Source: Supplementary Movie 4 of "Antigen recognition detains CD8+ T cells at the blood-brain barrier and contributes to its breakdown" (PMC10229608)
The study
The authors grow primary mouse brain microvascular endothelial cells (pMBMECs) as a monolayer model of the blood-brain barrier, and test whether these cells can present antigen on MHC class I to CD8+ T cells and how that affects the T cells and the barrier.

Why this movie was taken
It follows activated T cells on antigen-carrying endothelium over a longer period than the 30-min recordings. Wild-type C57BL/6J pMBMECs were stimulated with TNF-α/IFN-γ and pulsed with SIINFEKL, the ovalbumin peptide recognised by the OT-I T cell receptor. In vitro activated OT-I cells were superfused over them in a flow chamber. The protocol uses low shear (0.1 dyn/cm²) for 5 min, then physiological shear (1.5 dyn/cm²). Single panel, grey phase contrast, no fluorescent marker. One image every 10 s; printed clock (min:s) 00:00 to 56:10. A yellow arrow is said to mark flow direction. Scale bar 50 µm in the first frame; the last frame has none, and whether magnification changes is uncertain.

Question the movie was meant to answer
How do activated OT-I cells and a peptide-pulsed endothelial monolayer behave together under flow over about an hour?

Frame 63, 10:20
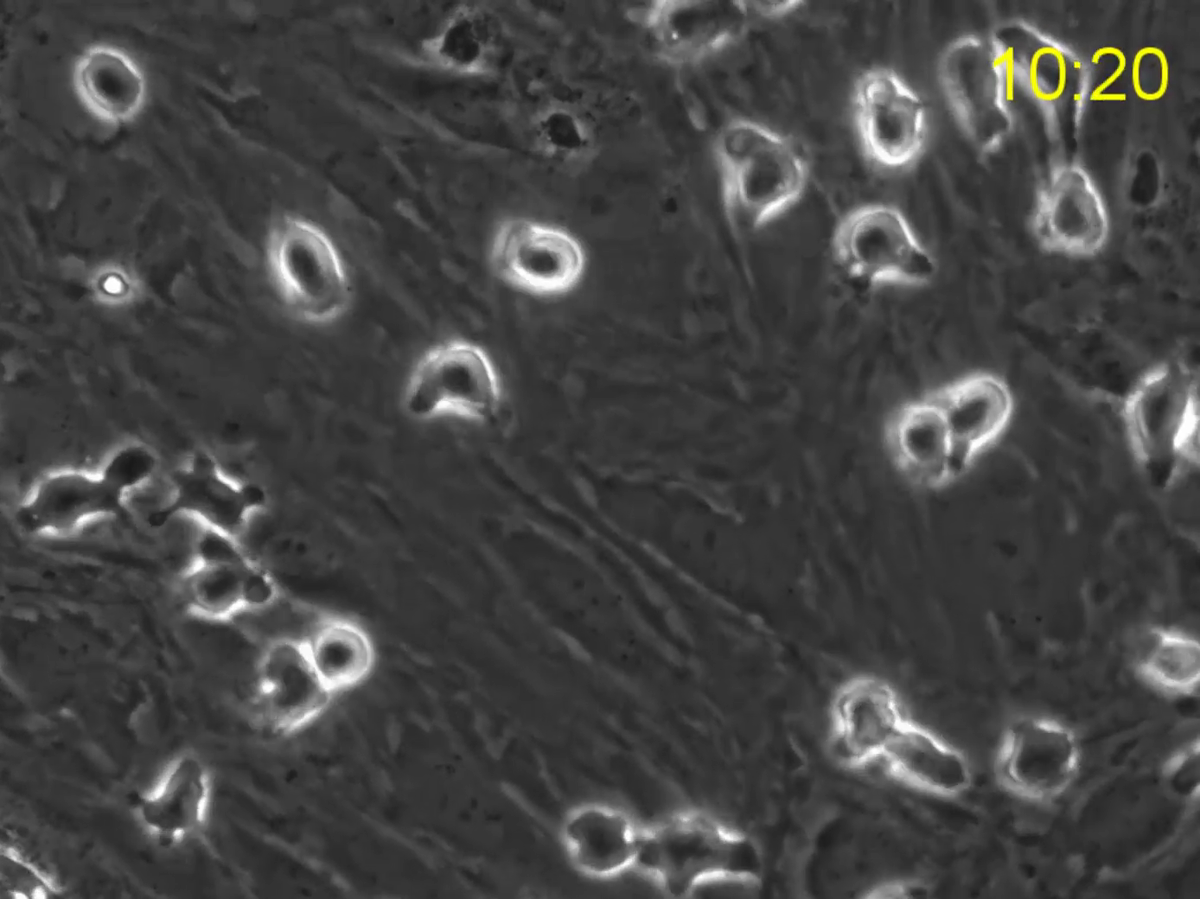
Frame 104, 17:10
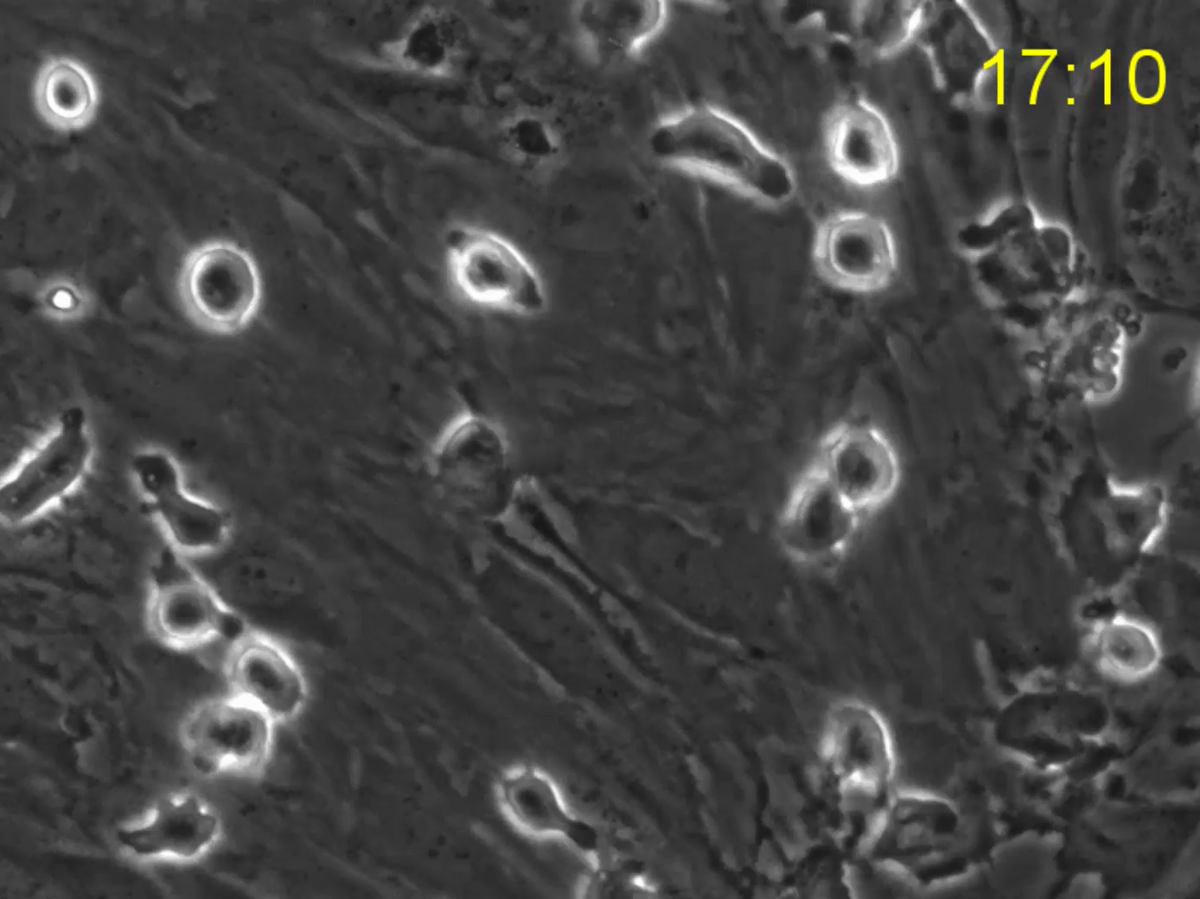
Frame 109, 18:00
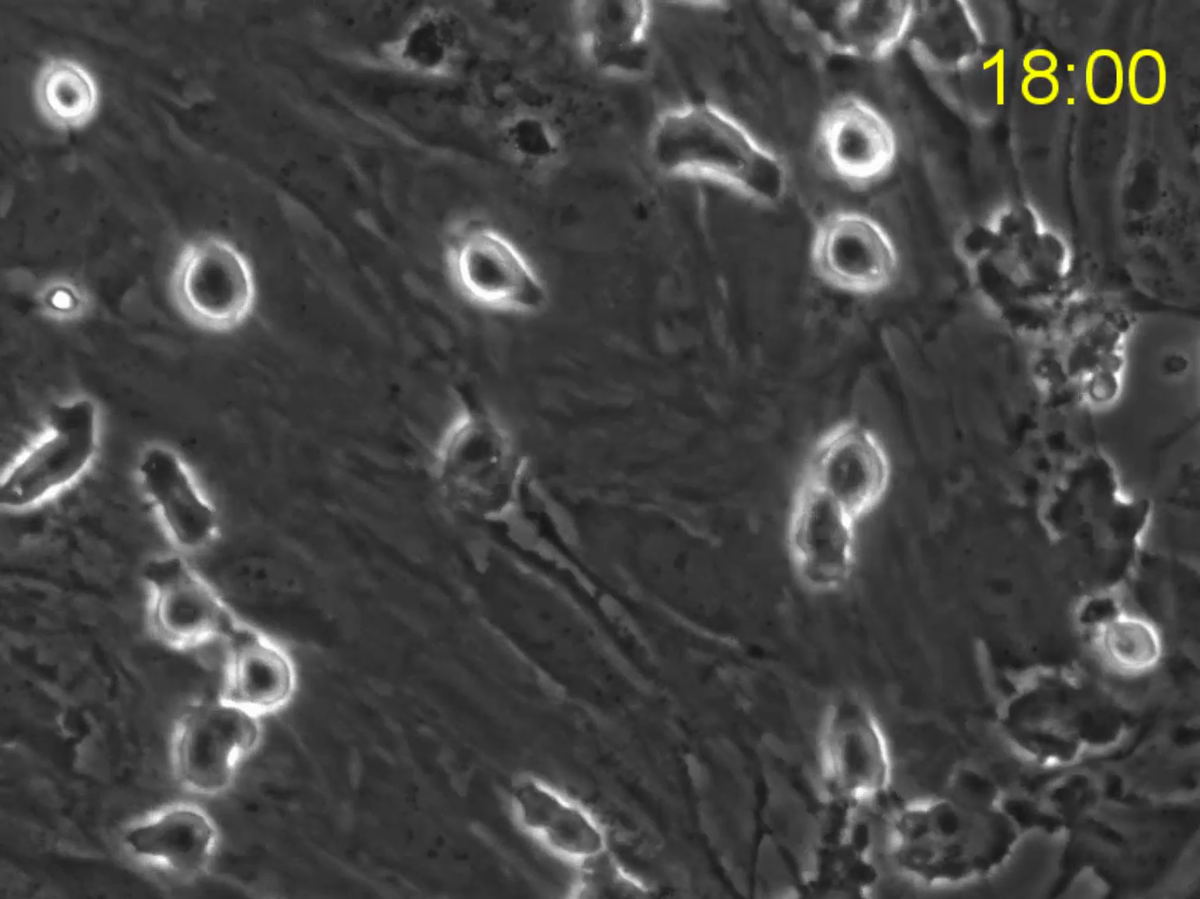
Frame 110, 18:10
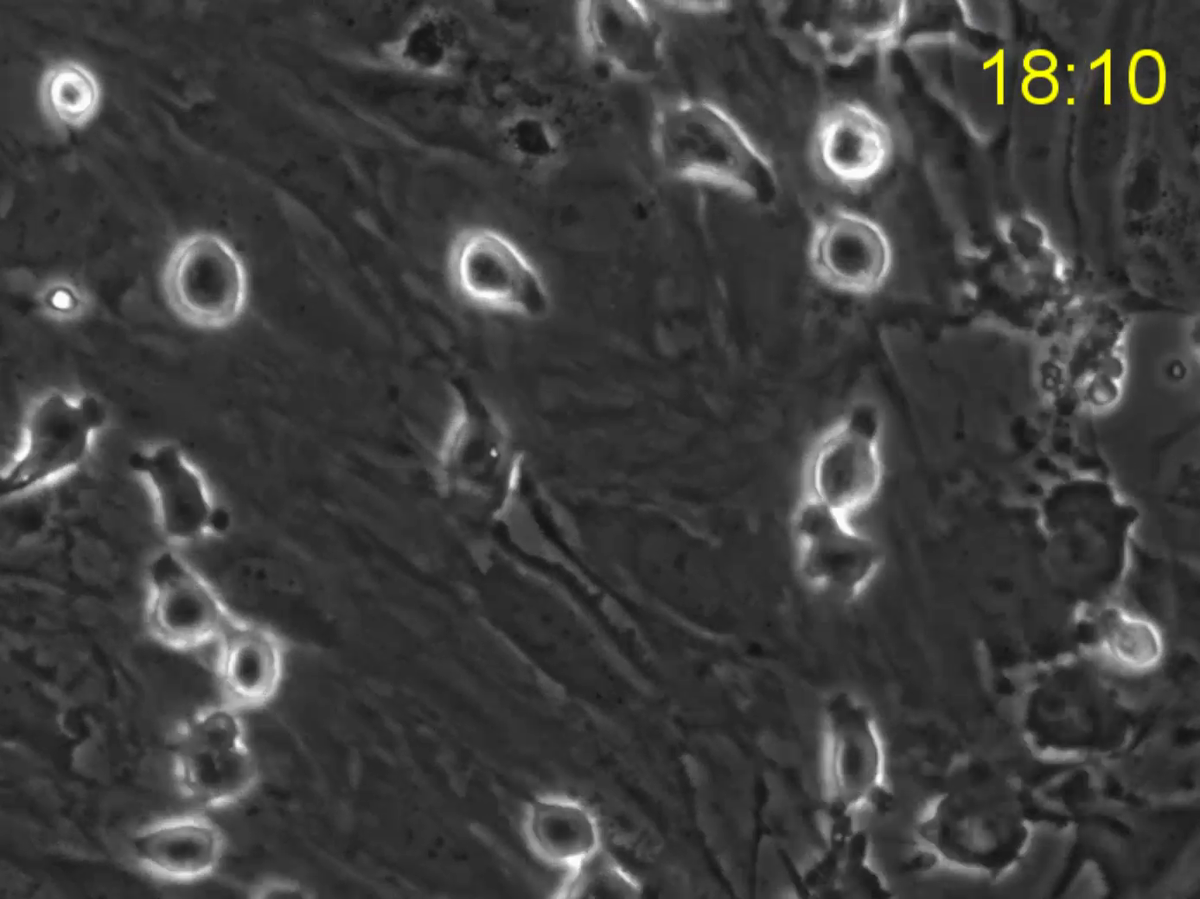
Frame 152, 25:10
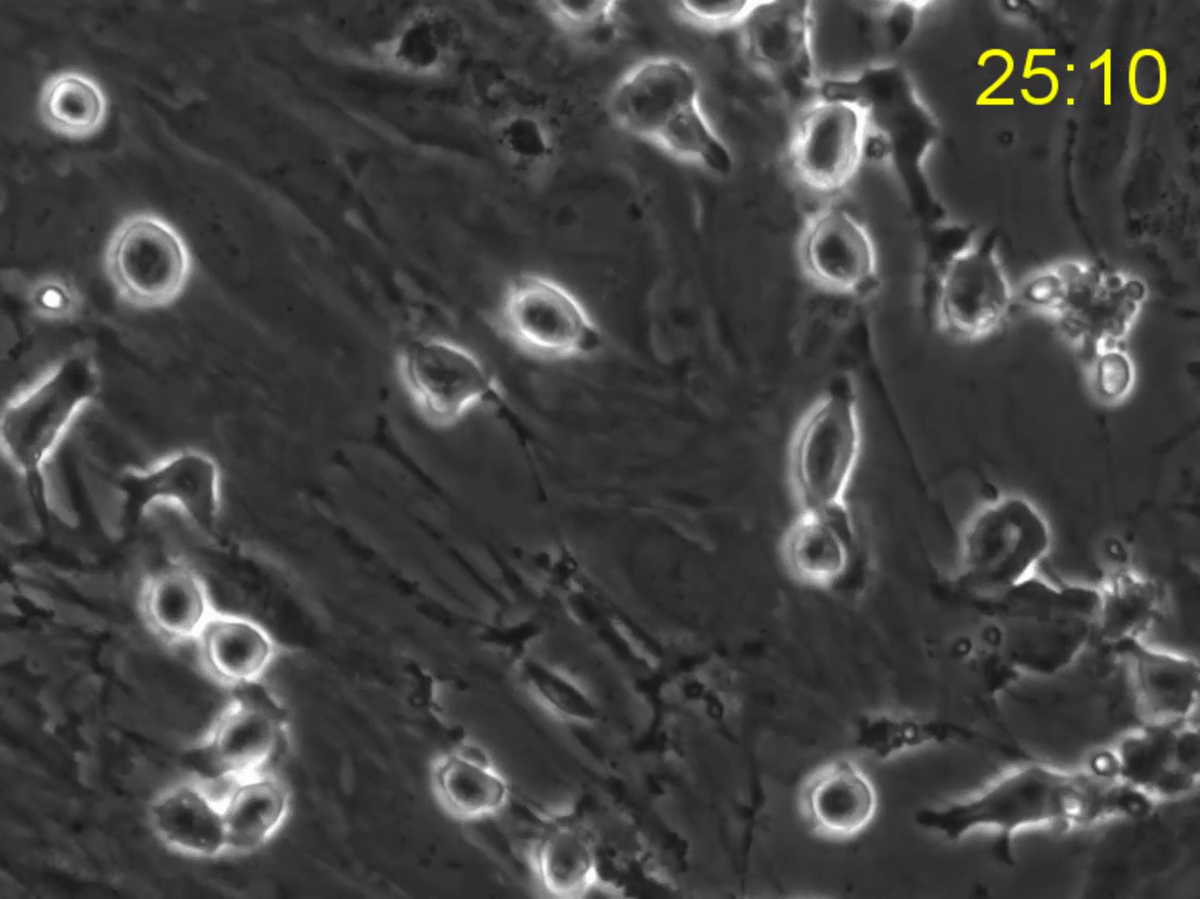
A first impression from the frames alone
Both long borders of one endothelial cell become conspicuous about ten minutes before it fragments. Frames: two nearly parallel ridges outlining a spindle beyond the central T cell sharpen between about 10:20 and 17:10 while the area between them stays smooth. Threads and granules appear there only from about 21:40, and the main gap opens in the same area from 26:00, leaving a shrunken spindle to the end. Inference: a whole cell may be contracting away from its neighbours, so border splitting would be an early sign of a doomed cell rather than a local hole made by a crossing T cell. The T cell at its tip is a candidate attacker. It is not certain that the final spindle is the same cell.

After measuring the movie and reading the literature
A shrinking cell lets go T-cell end first
In one vessel-lining cell lying beside a parked killer T cell, a slit opens along its edge from the end nearest the T cell, the cell starts changing inside at about the same moment, and it shrinks to an attached spindle rather than breaking up within ten minutes.

What cannot be tested comes first: this movie has no junction, calcium or death marker and no T-cell removal, and the case is one endothelial cell. That the T cell caused the event, and that the cell is dying early, are inferences.

The sharpening the first reader saw is real. After registering out the zoom, contrast rises strongly at the tip and middle of the ridges and hardly at all in nearby surviving tissue. The ridges were, however, already dim borders at frame 32, and the two most obvious ones flank a bright slit; the nucleus-bearing cell A lies beside it.

The slit opens from the end where a T cell sits. Five equal boxes, clear of the T cell's bright halo at the frames checked, pass +20% at frames 74, 74, 78, 90 and 139. A dark protrusion of the T cell points at that end in frames 63-75.

A further test went against my first account, in which cell A's far border followed ten minutes later. Three of six boxes on that border, those at the T-cell end, change at frame 71, and so does A's interior; a small bright patch opens at A's own end at frames 66-72. Only the other three lag, to frames 117-129. The order is therefore better described as T-cell end first, with A changing as a whole, than as slit first and far border later. The first reader's idea of a contracting whole cell is thus partly supported, while the synchronous parting of both borders is not: the far border opens visibly only at 24:20-24:50. A's far edge also moves slightly outward early on, which does not fit simple contraction.

Followed frame by frame, A becomes the final spindle, stays attached, and turns bright and granular only at about 51:30-54:00. It does not fragment on the stated schedule. Clumps at both ends of the slit do, and a thin third process cannot be excluded.

T-cell contact was not sufficient: of four isolated parked T cells, one had a cleft within the same 15 minutes. Damage at the right edge starts at the same time. Of seven control boxes none rose before frame 89; three rose later, apparently through T-cell entry or a brightness step.

Movie 3 shows a cleft in the antigen panel and none by eye in two control panels; Movie 6 shows one cell retracting; Movie 5 could not be read for order. The source reports monolayer disruption by 15 minutes and granule-dependent killing. What remains is an ordinary retraction with one detail of order, seen once.

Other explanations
(a) Purely local hole made by the T cell, with A's contraction secondary: about 0.2. For: tip-first order, T cell at the tip. Against: A's interior and upper far border change as early as the tip; 3 of 4 comparable T cells without a cleft.
(b) A thin third cell or process between A and B is the first to fail: about 0.15. For: the right ridge's upper end beads into a clump separate from A. Against: no separate nucleus seen, though thinness could hide one; A's interior changes early.
(c) Passive tearing from damage spreading at the right: about 0.1. For: same onset. Against: B boxes stay below +20%; cleft opens from the upper-left end.
(d) Display artefact: about 0.02. Against: registration, and 0 of 7 controls rising before frame 89. For: 2 of 7 controls do cross at the brightness step.
(e) Both long borders part strictly together, as first proposed: about 0.03. For: early change at the upper far border. Against: lower far border delayed and visible opening only at frames 147-150.

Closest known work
Nearest opened: PMC10229608, the source. Same: T cells on peptide-bearing brain endothelium disrupt the monolayer by 15 min, GrB-dependent, caspase-positive at 60 min. Left as new: only the order of borders within one cell and that the spindle persists.
PMC4457820 (opened, keyword passages): CD8+ T cells kill cross-presenting brain endothelium; no border order in passages returned.
PMC13742144 (opened, search words gave no match; abstract): CD8+ T cells induce RIPK1-regulated brain endothelial death; different emphasis.
PMC2516328, PMC4206459 (not opened, abstracts): CD8 T cells and perforin in BBB disruption in vivo.
PMC2367025 (not opened, abstract): rounding, border retraction and gaps after a thromboxane mimic; same morphology, other trigger.
That dying adherent cells retract before blebbing is general knowledge, not tested against a specific opened paper.

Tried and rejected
Feature registration failed, replaced by chained correlation. Whole-panel texture in Movie 3: dominated by T cells and compression, already different between panels at the start; not used. The claim that the whole far border lags by about ten minutes was dropped after a check. The claim that the slit alone leads, with cell A quiet, was dropped for the same reason. The base onset of frame 83 from a check is threshold-fragile: that box later falls back near 1.1x, and the equal boxes put the lower end at frames 90 and 139. Ridges as A's two long borders: rejected. Final spindle as a different cell: rejected. Six of seven searches targeted junction/retraction order or CTL killing, one CD8 BBB damage; no closer match.

